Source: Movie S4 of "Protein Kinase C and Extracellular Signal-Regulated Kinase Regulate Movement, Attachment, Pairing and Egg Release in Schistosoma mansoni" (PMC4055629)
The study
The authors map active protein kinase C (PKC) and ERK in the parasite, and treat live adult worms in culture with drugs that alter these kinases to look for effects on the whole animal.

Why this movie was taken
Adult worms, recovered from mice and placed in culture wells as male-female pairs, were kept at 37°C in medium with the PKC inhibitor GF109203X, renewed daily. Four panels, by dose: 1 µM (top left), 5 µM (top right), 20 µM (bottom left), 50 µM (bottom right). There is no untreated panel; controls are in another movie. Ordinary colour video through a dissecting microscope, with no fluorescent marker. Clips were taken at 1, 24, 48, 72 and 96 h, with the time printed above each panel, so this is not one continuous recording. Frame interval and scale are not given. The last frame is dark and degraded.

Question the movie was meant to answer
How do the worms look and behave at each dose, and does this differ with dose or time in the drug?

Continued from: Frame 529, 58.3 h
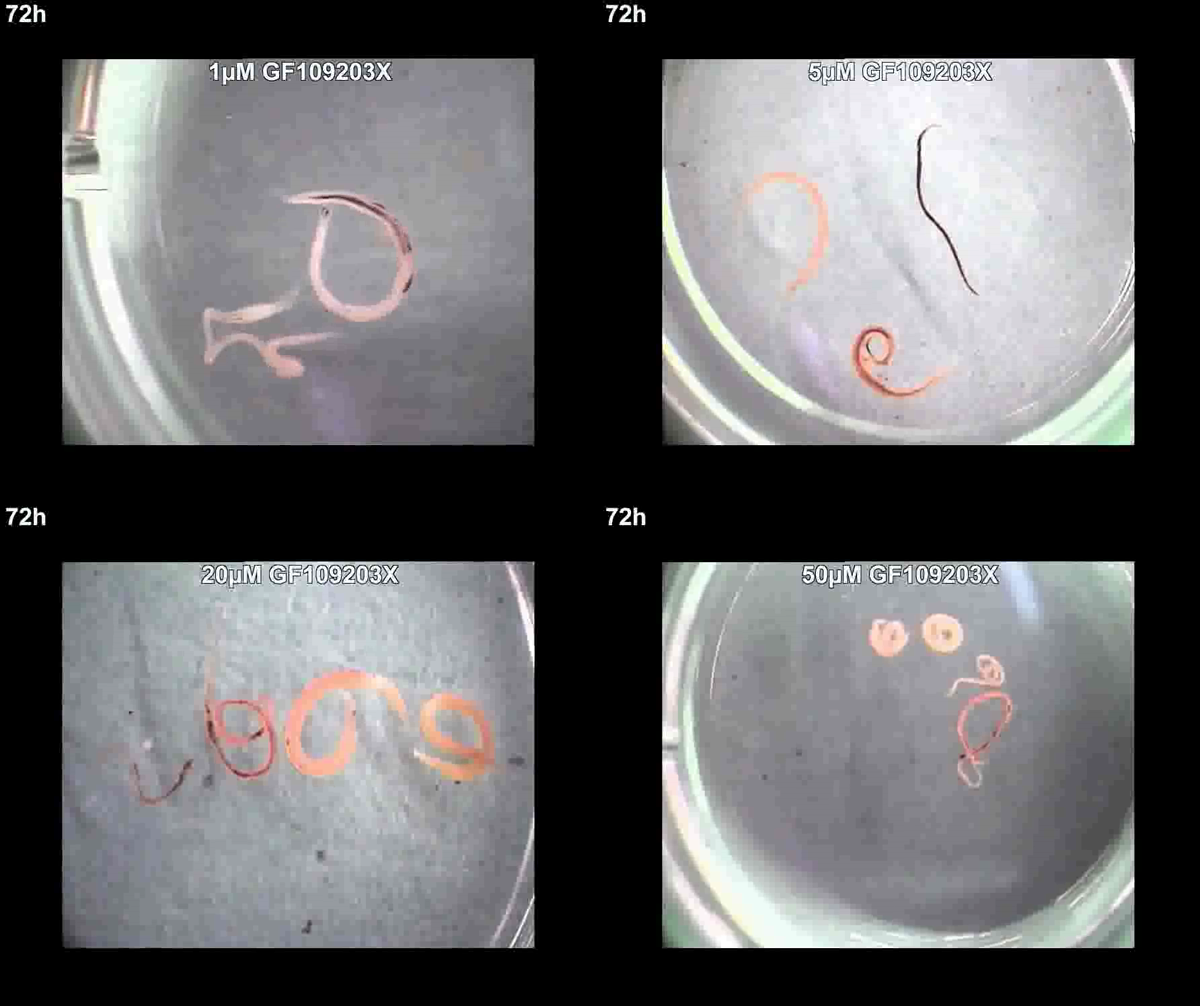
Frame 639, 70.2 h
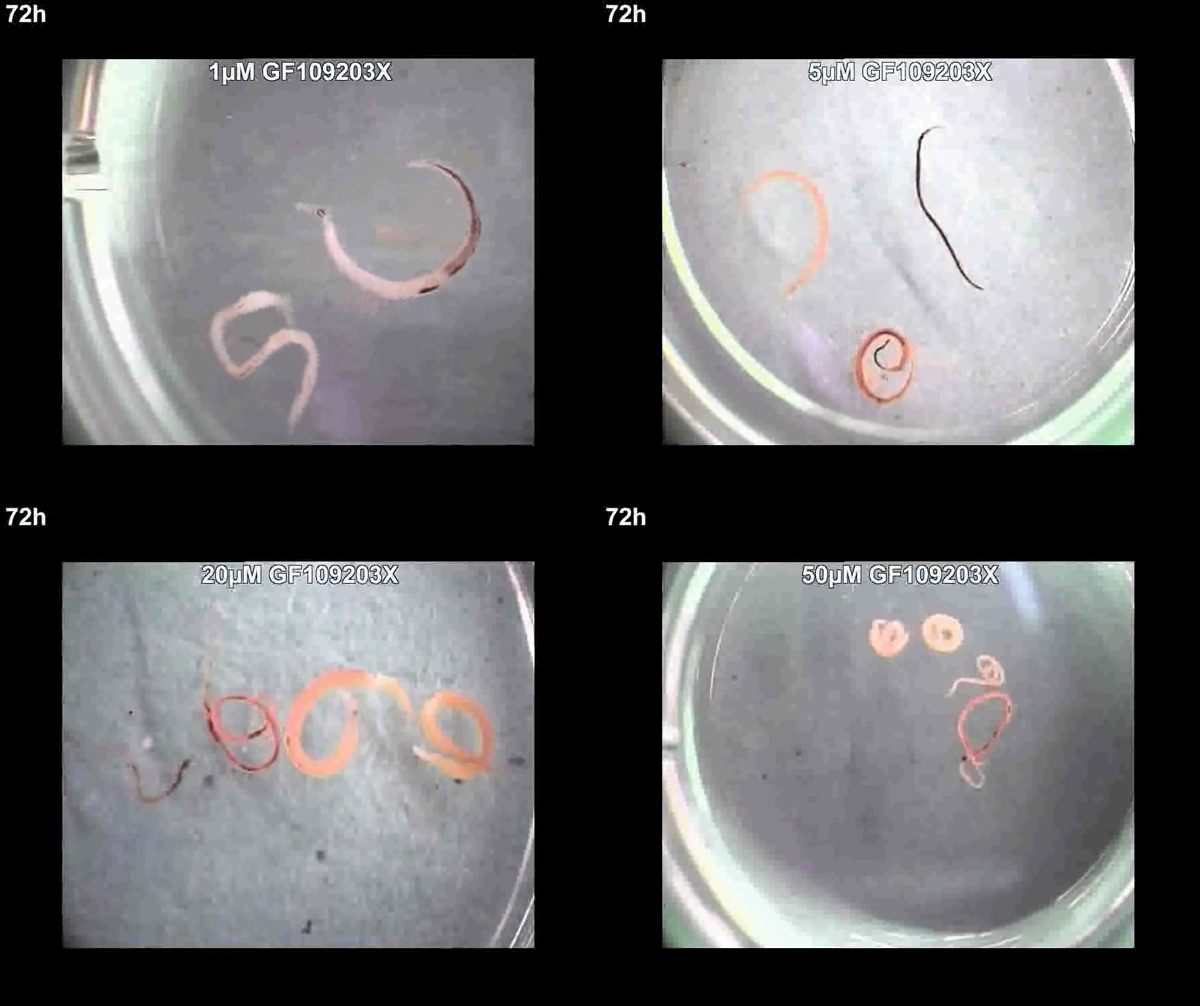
At 72 h, worms held apart from a partner at 5 µM and above have almost stopped moving, while the remaining couples still bend strongly. The clock is unchanged, so this is one clip. At 1 µM, the paired male opens his closed loop by swinging his slender end outward, then slowly curls it back, with the female's dark gut still along him. The zigzag male folds into a loop, winds into a ring and unrolls into an S, so his muscles alternate between shortening and relaxing. A thin, broken dark line along part of his body could be a female with little gut pigment, so whether he is single is unclear.

At 5 µM, the couple keeps its spiral, then late on wraps the free end into a ring, as the female's dark end bends within it. The separated male and female barely shift. At 20 µM, one slender worm slightly reshapes her loop beside nearly static males. At 50 µM, both tight coils persist without relaxing, consistent with sustained contraction, but also with rigidity or death.

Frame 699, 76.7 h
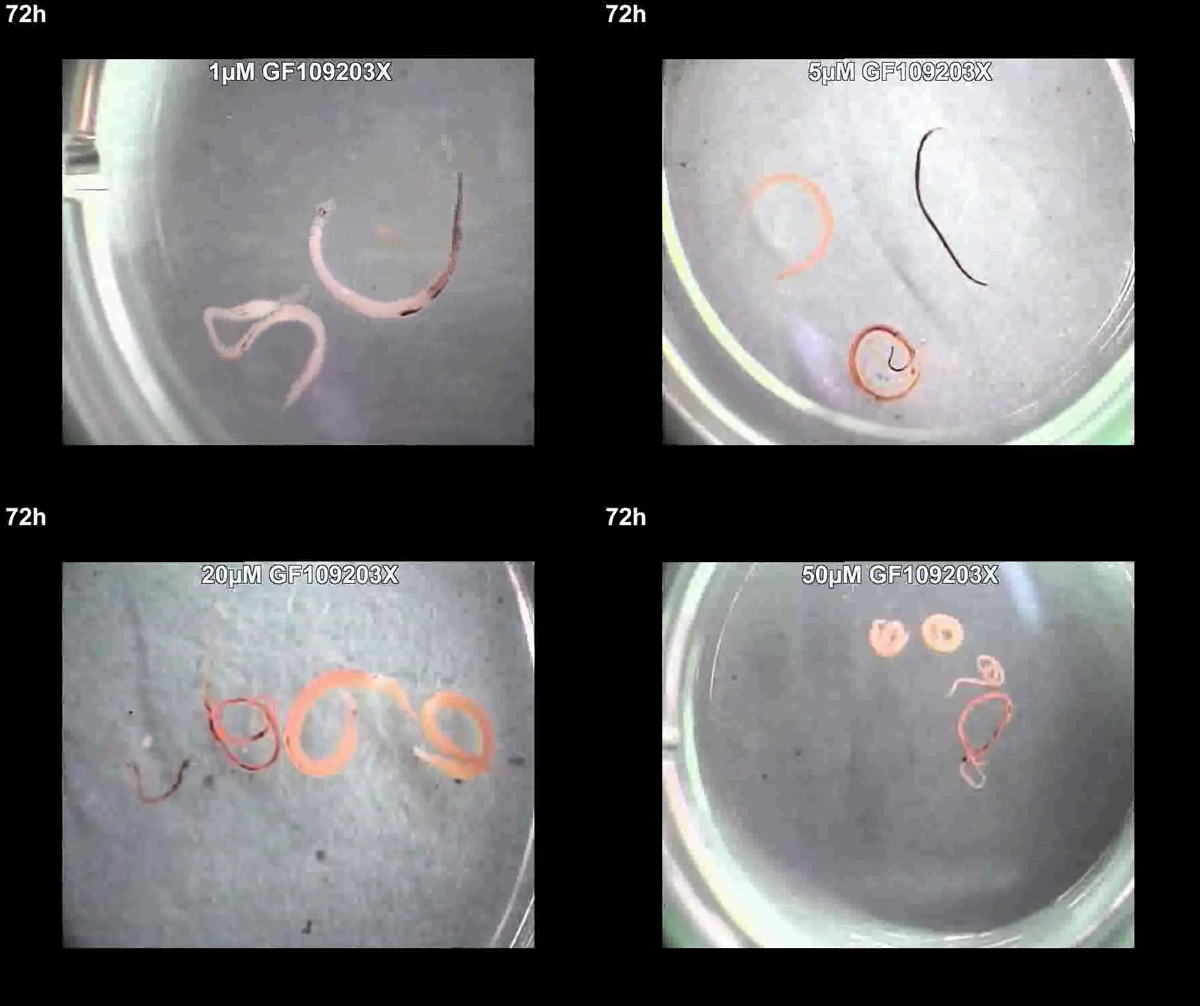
Body-wall muscle at 1 µM still alternates between opposite sides of the body after 72 h, the unchanged clock placing this in the same clip. The paired male slowly curls his slender half inward, then abruptly reverses, swinging it out past straight before bringing it upright. The female's dark gut travels with him, so whole-body bending does not break his grip. Longitudinal muscle probably shortens along one flank and then the other. A small ring near his opposite, pale tip may be the ventral sucker, which would make the swinging half his hind end. The unpaired-looking male folds his S until two stretches of body nearly touch.

At 5 µM, the couple relaxes its spiral into a wide ring while the female's dark end swings within it. The separated male slowly deepens his C, so he is weakened rather than paralysed; his former partner hardly moves. At 20 µM the males stay essentially still, and at 50 µM all four worms do, including the tightly coiled males. Persistent coiling still cannot distinguish contracture from death.

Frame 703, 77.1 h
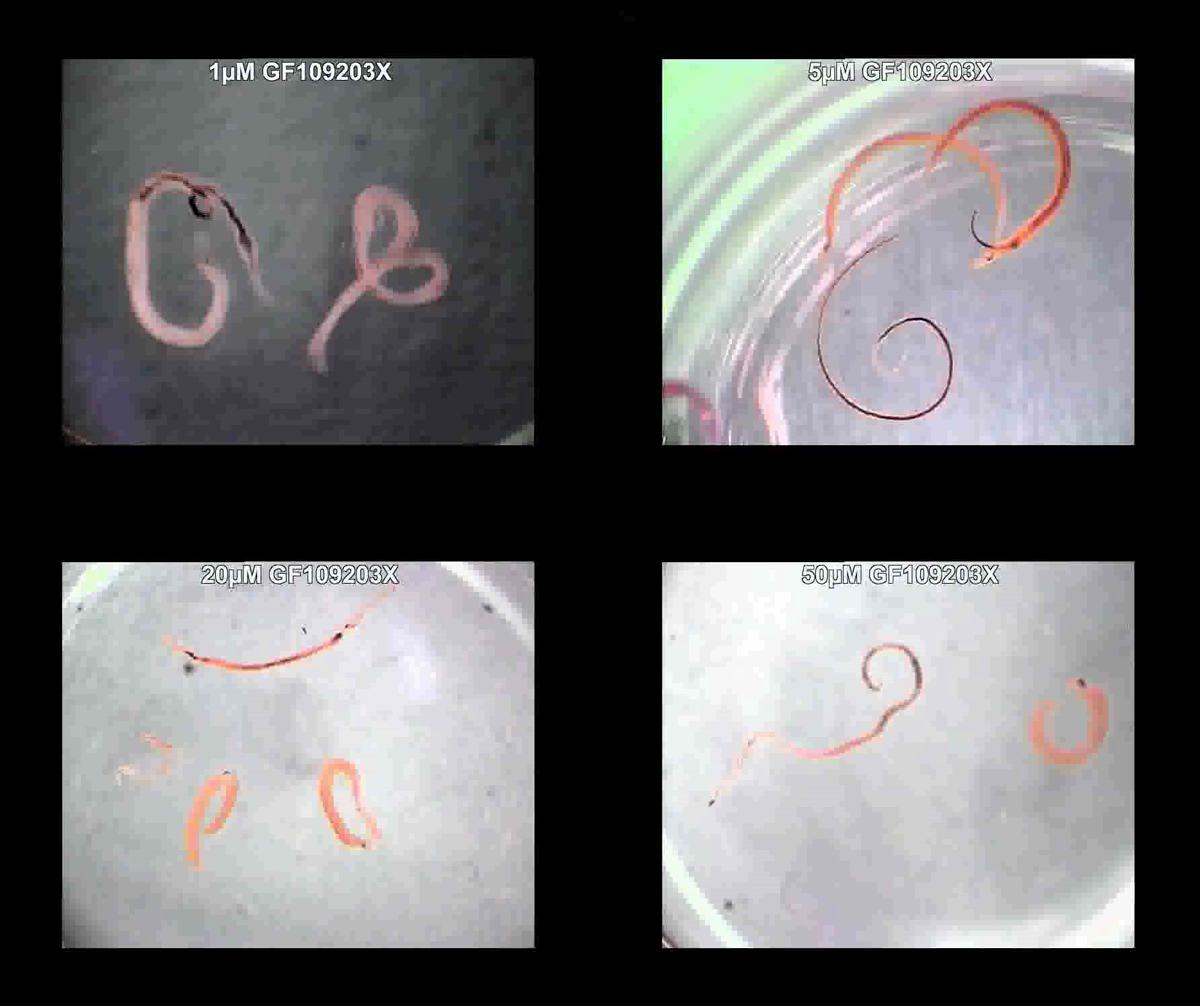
By what is probably 96 h, the pairing bond still holds in one couple at each of the two lower doses, while the worms visible at 20 and 50 µM remain single. The scene has cut to new clips with no clock showing, so none of these changes was filmed. At 1 µM, one female's dark gut runs along her male, with a tight loop outside his canal. The other male is folded into broad loops with no clear gut line inside him, which fits his being unpaired, although a female who had emptied her gut would be hard to see.

At 5 µM, one male still holds a female whose thin end protrudes; the single male lies across them, and the separated female has wound from nearly straight into a spiral, so she probably still moves.

At 20 µM, both males are bent into narrow hooks; one slender worm is stretched out with patchy gut pigment, and a second, small and very pale, lies curled apart from the males. Her pallor suggests little blood in the gut. At 50 µM, only one male and one slender worm are in view. His open C suggests the 72 h coils were not permanently locked, although dying muscle or handling could also have loosened them.

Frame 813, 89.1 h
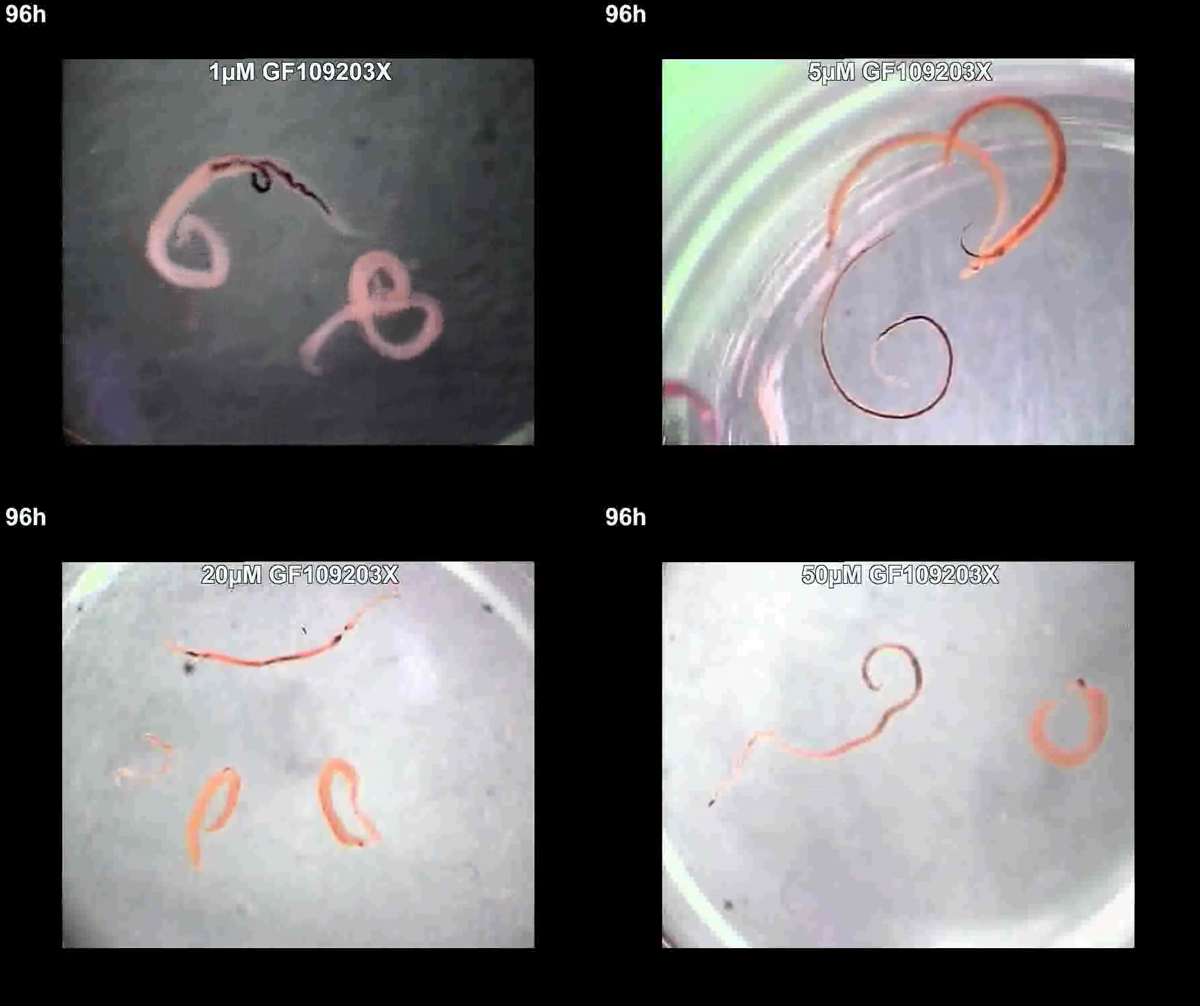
At 96 h, now confirmed by the clock, strong body-wall bending survives clearly only at 1 µM. There the paired male first closes his C into a ring, then reverses: the slender end carrying the female swings outward and extends while his broad opposite end winds into a tight curl. Neighbouring regions of his muscle can therefore still relax and shorten separately, and the female's small exposed loop stays with him throughout, so the remaining hold survives the bending. The single-looking male collapses and rebuilds one of his loops, so an apparent lack of a partner does not by itself mean weakness.

At 5 µM, the couple shifts only slightly with the female's protruding tip, and the separated female keeps her outer spiral but slowly uncurls her pale inner tip, which supports her having wound it up herself. At 20 µM, the stretched slender worm bends slightly near one end while both males stay still. At 50 µM, neither visible worm moves, so the male's open C may reflect passive loosening rather than recovery. Paralysis and death still cannot be separated.

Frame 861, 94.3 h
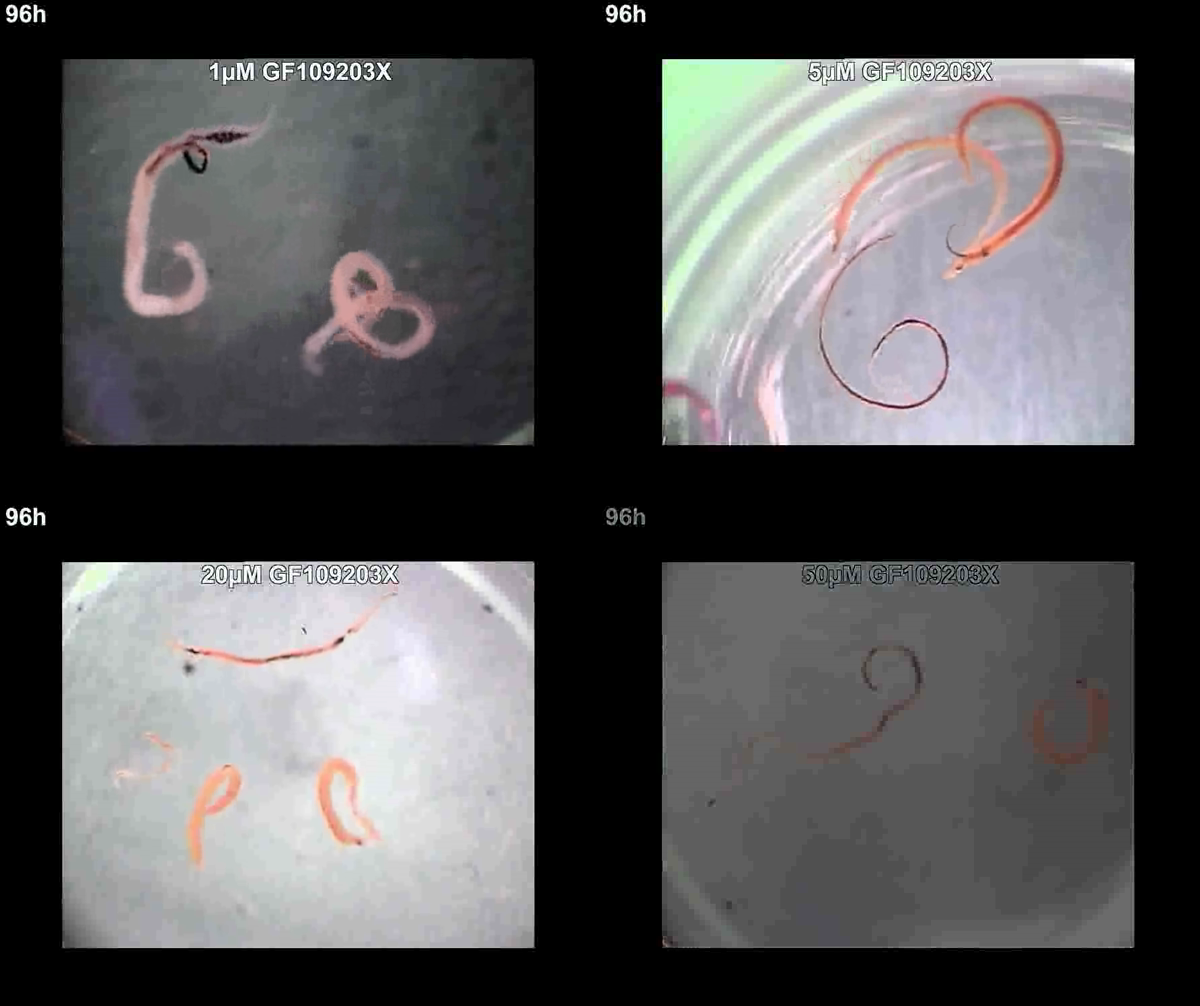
At 96 h, the 1 µM paired male is still the only worm making large body bends, and he now reverses the curl I described. Over the first half he unwinds his broad end from a tight curl to an open hook while raising the slender end that carries the female, then he slows. Longitudinal muscle along the inner flank must relax for this, so his coils remain reversible; her loop stays exposed and the pairing holds. The single-looking male squeezes one loop nearly shut, then reopens it.

At 5 µM, the couple hooks one end slightly inward, and the separated female kinks and then rounds her inner coil, so she is still contracting. At 20 µM, one hooked male draws his free limb up late in the interval and visibly shrinks his loop, by about a body width, so even after four days at this dose some muscle still shortens; the other worms hardly change. At 50 µM, both worms stay frozen until the video fades. Motor failure is therefore graded with dose, and only 50 µM is consistent with complete loss of movement, though death and non-PKC effects remain possible there.

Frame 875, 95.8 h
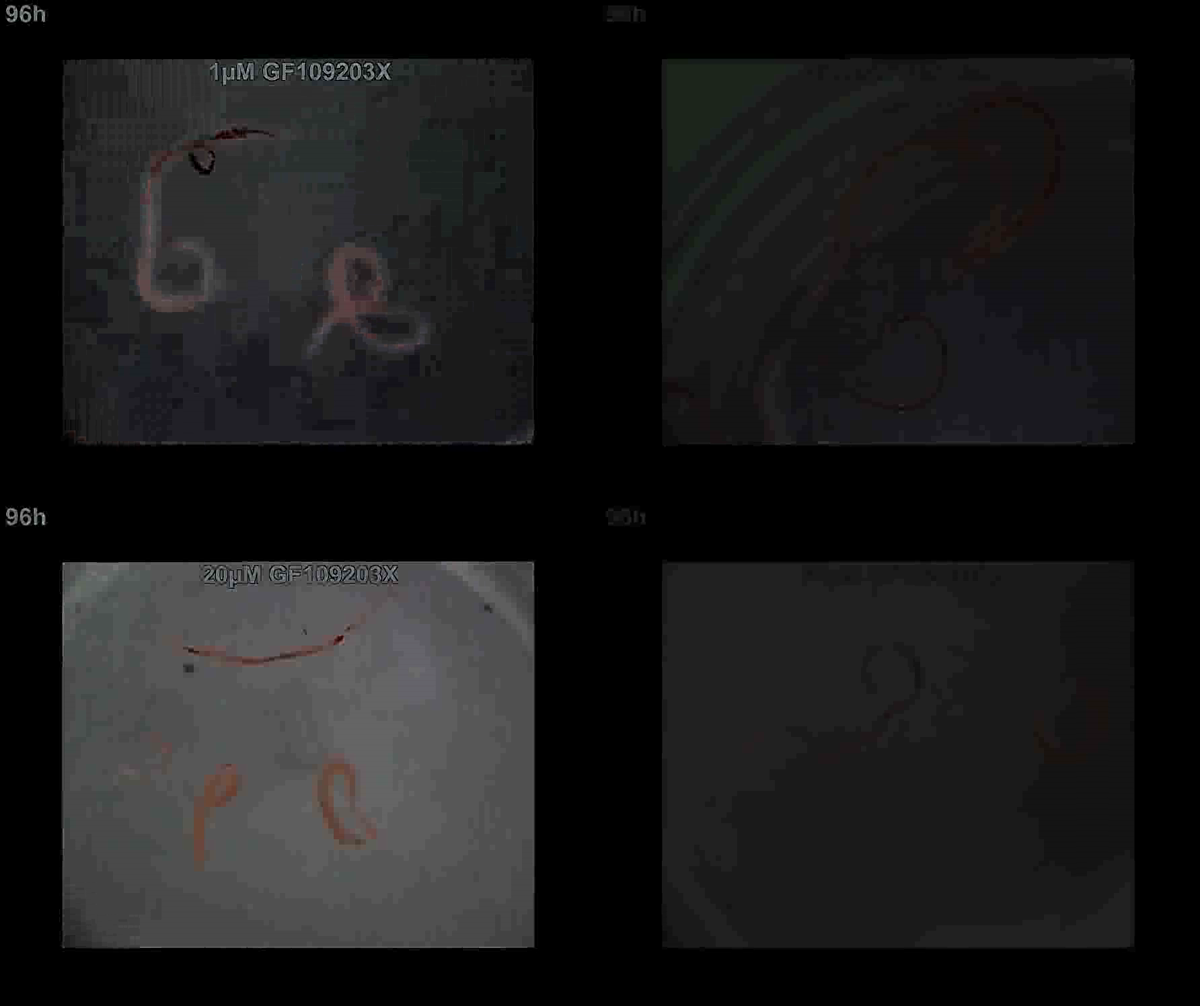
At 96 h, the worms add only small posture changes before the clips fade out. At 1 µM, the paired male's body-wall muscle is still working: his trunk shifts slightly and his broad end draws its open hook back toward a ring, so the unwinding I described has probably begun to reverse. The female's dark gut and small exposed loop stay with him. The single-looking male appears to flatten his lower loop, though darkening makes its edge less certain.

At 5 µM, the couple and the separated female hold still until their panel fades, and the worms at 20 µM do the same. Because the 5 µM female had just moved, a pause this brief does not mean paralysis. At 50 µM, the fading panel leaves only faint outlines of the male's open C and the slender worm's hook, in the postures they already held, so it adds no new evidence.

Across the clips, pairing fails earlier and movement declines more at higher doses, consistent with kinase inhibition impairing neuromuscular control. With about two couples per dose and no untreated panel here, general toxicity or death remains possible at the top doses.

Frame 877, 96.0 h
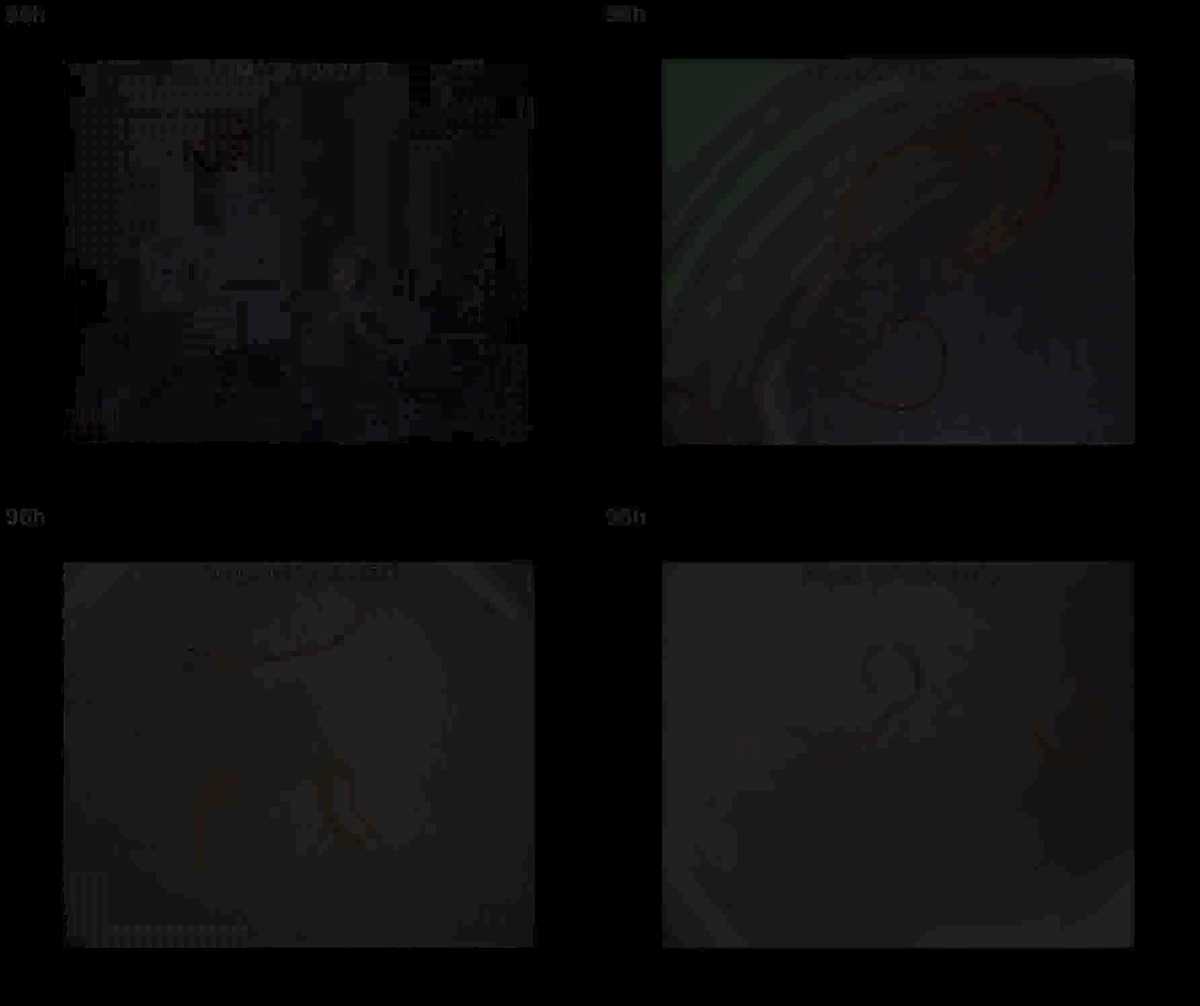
No worm visibly changes posture as the 96 h clips fade out, so this frame adds no new evidence about neuromuscular function. At 5 µM the joined couple, the male lying across them and the separated female keep their curves, and at 20 µM both males stay hooked beside the stretched slender worm. At 50 µM the male's open C and parts of the slender worm's hooked, trailing body can still be made out faintly, and they match the outlines just before. Resting muscle tone, rigidity or death could all hold these shapes over so short a time.

The 1 µM worms are lost to video degradation, so whether the paired male finished recoiling is unknown. Their disappearance is not a drug effect, and the last readable view still has him moving with his female attached.

